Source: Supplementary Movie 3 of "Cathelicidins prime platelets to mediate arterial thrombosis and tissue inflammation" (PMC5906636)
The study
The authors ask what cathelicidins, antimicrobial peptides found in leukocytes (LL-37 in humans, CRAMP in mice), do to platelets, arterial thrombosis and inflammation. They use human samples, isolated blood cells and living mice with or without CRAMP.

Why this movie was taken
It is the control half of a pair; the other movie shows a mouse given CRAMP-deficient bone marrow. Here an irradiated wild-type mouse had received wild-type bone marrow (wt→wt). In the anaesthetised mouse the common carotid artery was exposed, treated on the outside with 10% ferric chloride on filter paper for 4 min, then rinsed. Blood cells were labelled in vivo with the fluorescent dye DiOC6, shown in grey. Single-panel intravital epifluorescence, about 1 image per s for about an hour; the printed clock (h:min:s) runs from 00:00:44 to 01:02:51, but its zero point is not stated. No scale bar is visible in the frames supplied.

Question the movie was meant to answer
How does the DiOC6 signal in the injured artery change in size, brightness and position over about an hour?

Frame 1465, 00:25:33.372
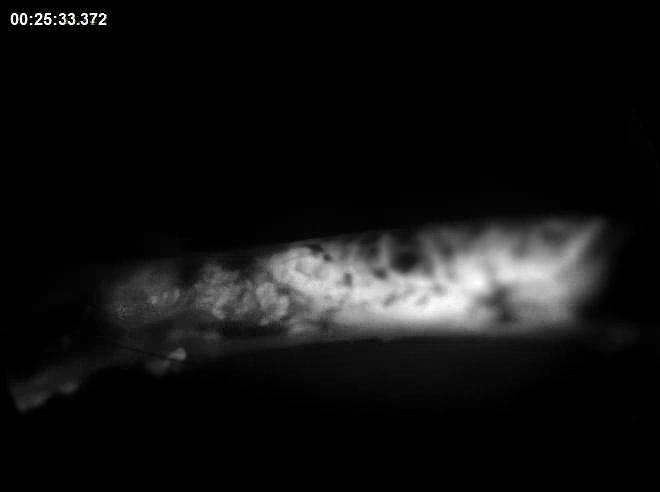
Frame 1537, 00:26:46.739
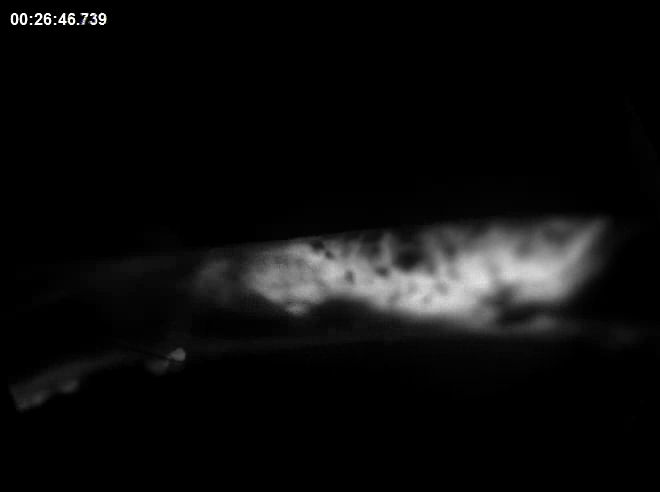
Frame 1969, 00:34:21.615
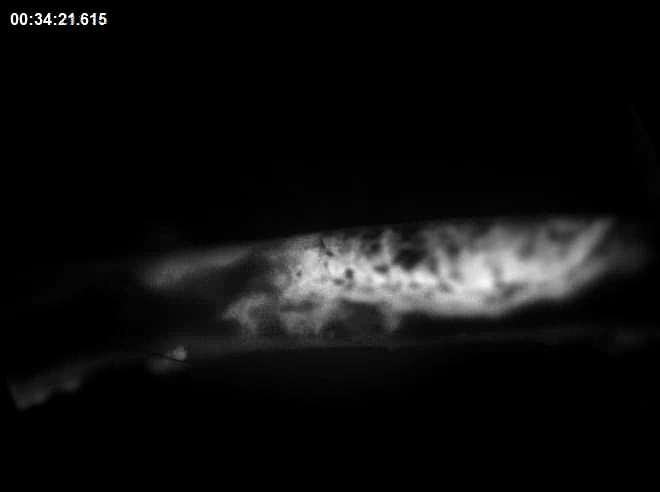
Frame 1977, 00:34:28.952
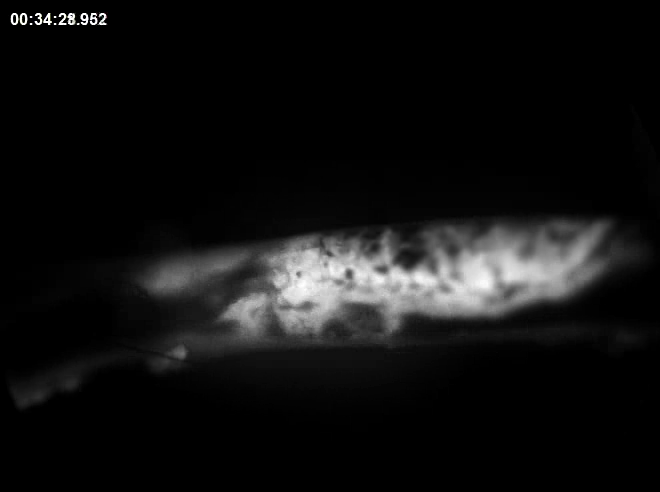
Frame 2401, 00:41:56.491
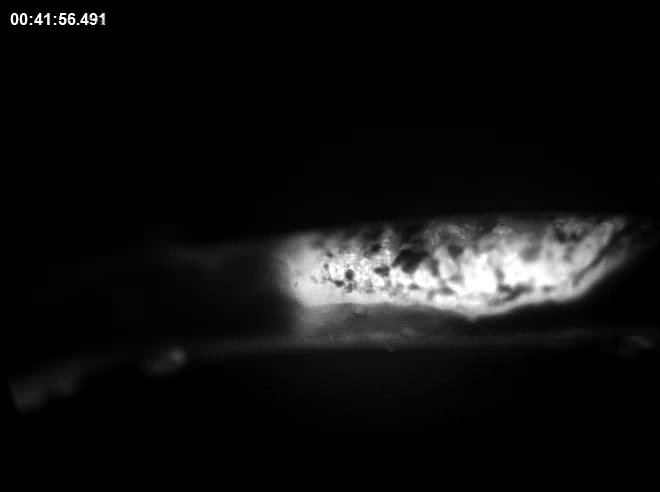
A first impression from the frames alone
An oblique fault line separates core from new growth in rounds 1 and 3, near the later trimmed face. Seen: at 23:50 a sharp oblique border divides the bright core from dimmer lobed aggregates before those are lost. At 48:40 a dark cleft of similar slant and place separates newly collected aggregates from the core; it fills by 49:46, yet the head is again lost by 55-56 min, leaving a steep face close to it. Inference: new aggregates probably collect against the core but join it poorly, so the interface is a mechanical weak plane whose visible closure does not mean firm bonding. A smooth fibrin or compacted platelet surface with few open binding sites could do this, as could a thin flow channel kept open by pressure.

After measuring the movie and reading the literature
Clot gap is not where it breaks
A dark slanting gap seen twice in a growing mouse artery clot is not where the clot breaks: newer material on both sides of the gap is lost over a few minutes, and the clot wears back to about its earlier edge or slightly beyond it.

After ferric chloride injury this wild-type chimeric artery forms a compact, holed mass of labelled cells. In three rounds, looser aggregate collects at its left, presumed downstream, end and is lost. The first reader proposed that an oblique fault joins core to new growth and marks where the clot breaks.

What cannot be tested: bonding and composition (no fibrin or activation label), depth and flow.

The lines are real in 2 of 3 rounds: a slanting border around 1345-1408 and a cleft of similar slant at 2766-2794. After registration, residual at most 2 px, they lie 4.6 px apart in a seeded trace, but 9.4 px (median) in an unseeded one, with wide scatter. One pair cannot exclude chance.

The fault reading fails in round 3, the only round where the earlier face, the cleft and the later face can all be compared. The core face before the round lay 39 px from the cleft, whose position was almost empty, 4-8% of core brightness at 2577 and 2703. The gap therefore separated clumps of new growth. Afterwards the face was 38 px from it. Material on both sides was lost, the core side slightly first, opposite to parting at the cleft. In favour of the reader, round 1 first uncovered an edge near its border at 1478, before wearing 38 px inside it by 1800.

A narrower pattern remains. In 3 of 3 testable regrowths, two here and one in the CRAMP-deficient mouse of Movie 4, the clot wore back to within about 13 px of its pre-round edge. Only round 2 stopped there. Round 3 and Movie 4 crossed it and settled mostly 7-13 px further in. An earlier impression of return within 2-4 px came from chosen frames and is withdrawn. This weakens, without excluding, the idea that the old core surface bonds poorly.

Familiar core-and-shell behaviour covers these facts: a dense core lasts and loose outer platelets are shed (PMC8745592; PMC13004377; PMC6191445). A fibrin cap (PMC3681659) is possible but untested. That the gap is a flow channel is inference.

The source paper measures size and occlusion times; Fig. 2a prints long and trimmed states without comment, and Fig. 1 shows no such time course. Supplementary figure pages were not viewed. In sum: real dark lines, not a fault plane, and an ordinary example of clot shedding seen in two mice.

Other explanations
1) Weak plane at the cleft (first reader). For: two lines at nearly the same place and slant; round 1 first exposed an edge near its border (1478). Against: round 3 face 38-39 px away before and after, both sides lost with the core side slightly first, no line in round 2 although its head was lost too. About 0.05.
2) Weak bonding at the OLD CORE FACE. For: 3 of 3 regrowths wear back to about it. Against: only 1 of 3 stops there; the other 2 pass it without a clear pause and settle mostly 7-13 px further in; loss is gradual. About 0.15.
3) Fixed vessel, injury-margin or flow feature sets the gap's place. For: the lines lie close although the site was nearly empty between rounds. Against: one pair, absent in round 2, unseeded match no tighter than within-round scatter. About 0.35 for the recurrence; chance at least as likely.
4) Focus, motion or overlap in projection. For: repeated refocusing, single view. Against: lines persist over several sharp frames after registration. About 0.05 for their existence; their true 3-D position is untested.

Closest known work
Nearest: PMC8745592 (opened): core dense with fibrin, shell loose, weakly activated and fibrin-free; disaggregation under flow. Same idea; differs as in vitro human blood, no repeated rounds. PMC13004377 (opened): growth, shrinkage, stabilisation; ADP-only platelets detach, thrombin-activated ones stay; includes a FeCl3 mouse carotid simulation. PMC6191445 (opened): shear-exposed peripheral platelets favour dissolution; laser injury, cremaster arterioles. PMC3681659 (opened): fibrin cap limits growth except downstream; a denser network favours detachment as a whole; a model, no old/new weak plane. PMC10912926 and PMC5721151 could not be opened. Left as new: only that 3 of 3 carotid regrowths in two mice wore back to about, or just past, the earlier edge.

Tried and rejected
Edge tracing from inside the core failed at dark holes; a first path search crashed. The seeded cleft trace is not an independent test; the unseeded one jumps in several round-1 frames and after 2822. My first claim of return within 2.5-3.5 px rested on single frames and was withdrawn after the full time course. My first reading that far-side material outlasts or fades equally was refined by baseline subtraction: the core side goes slightly first, though glare from the bright core affects it. At 1562 the round-1 junction position is as bright as its surroundings (0.87-0.96), so that border was not permanent. No scale bar, so distances stay in pixels.

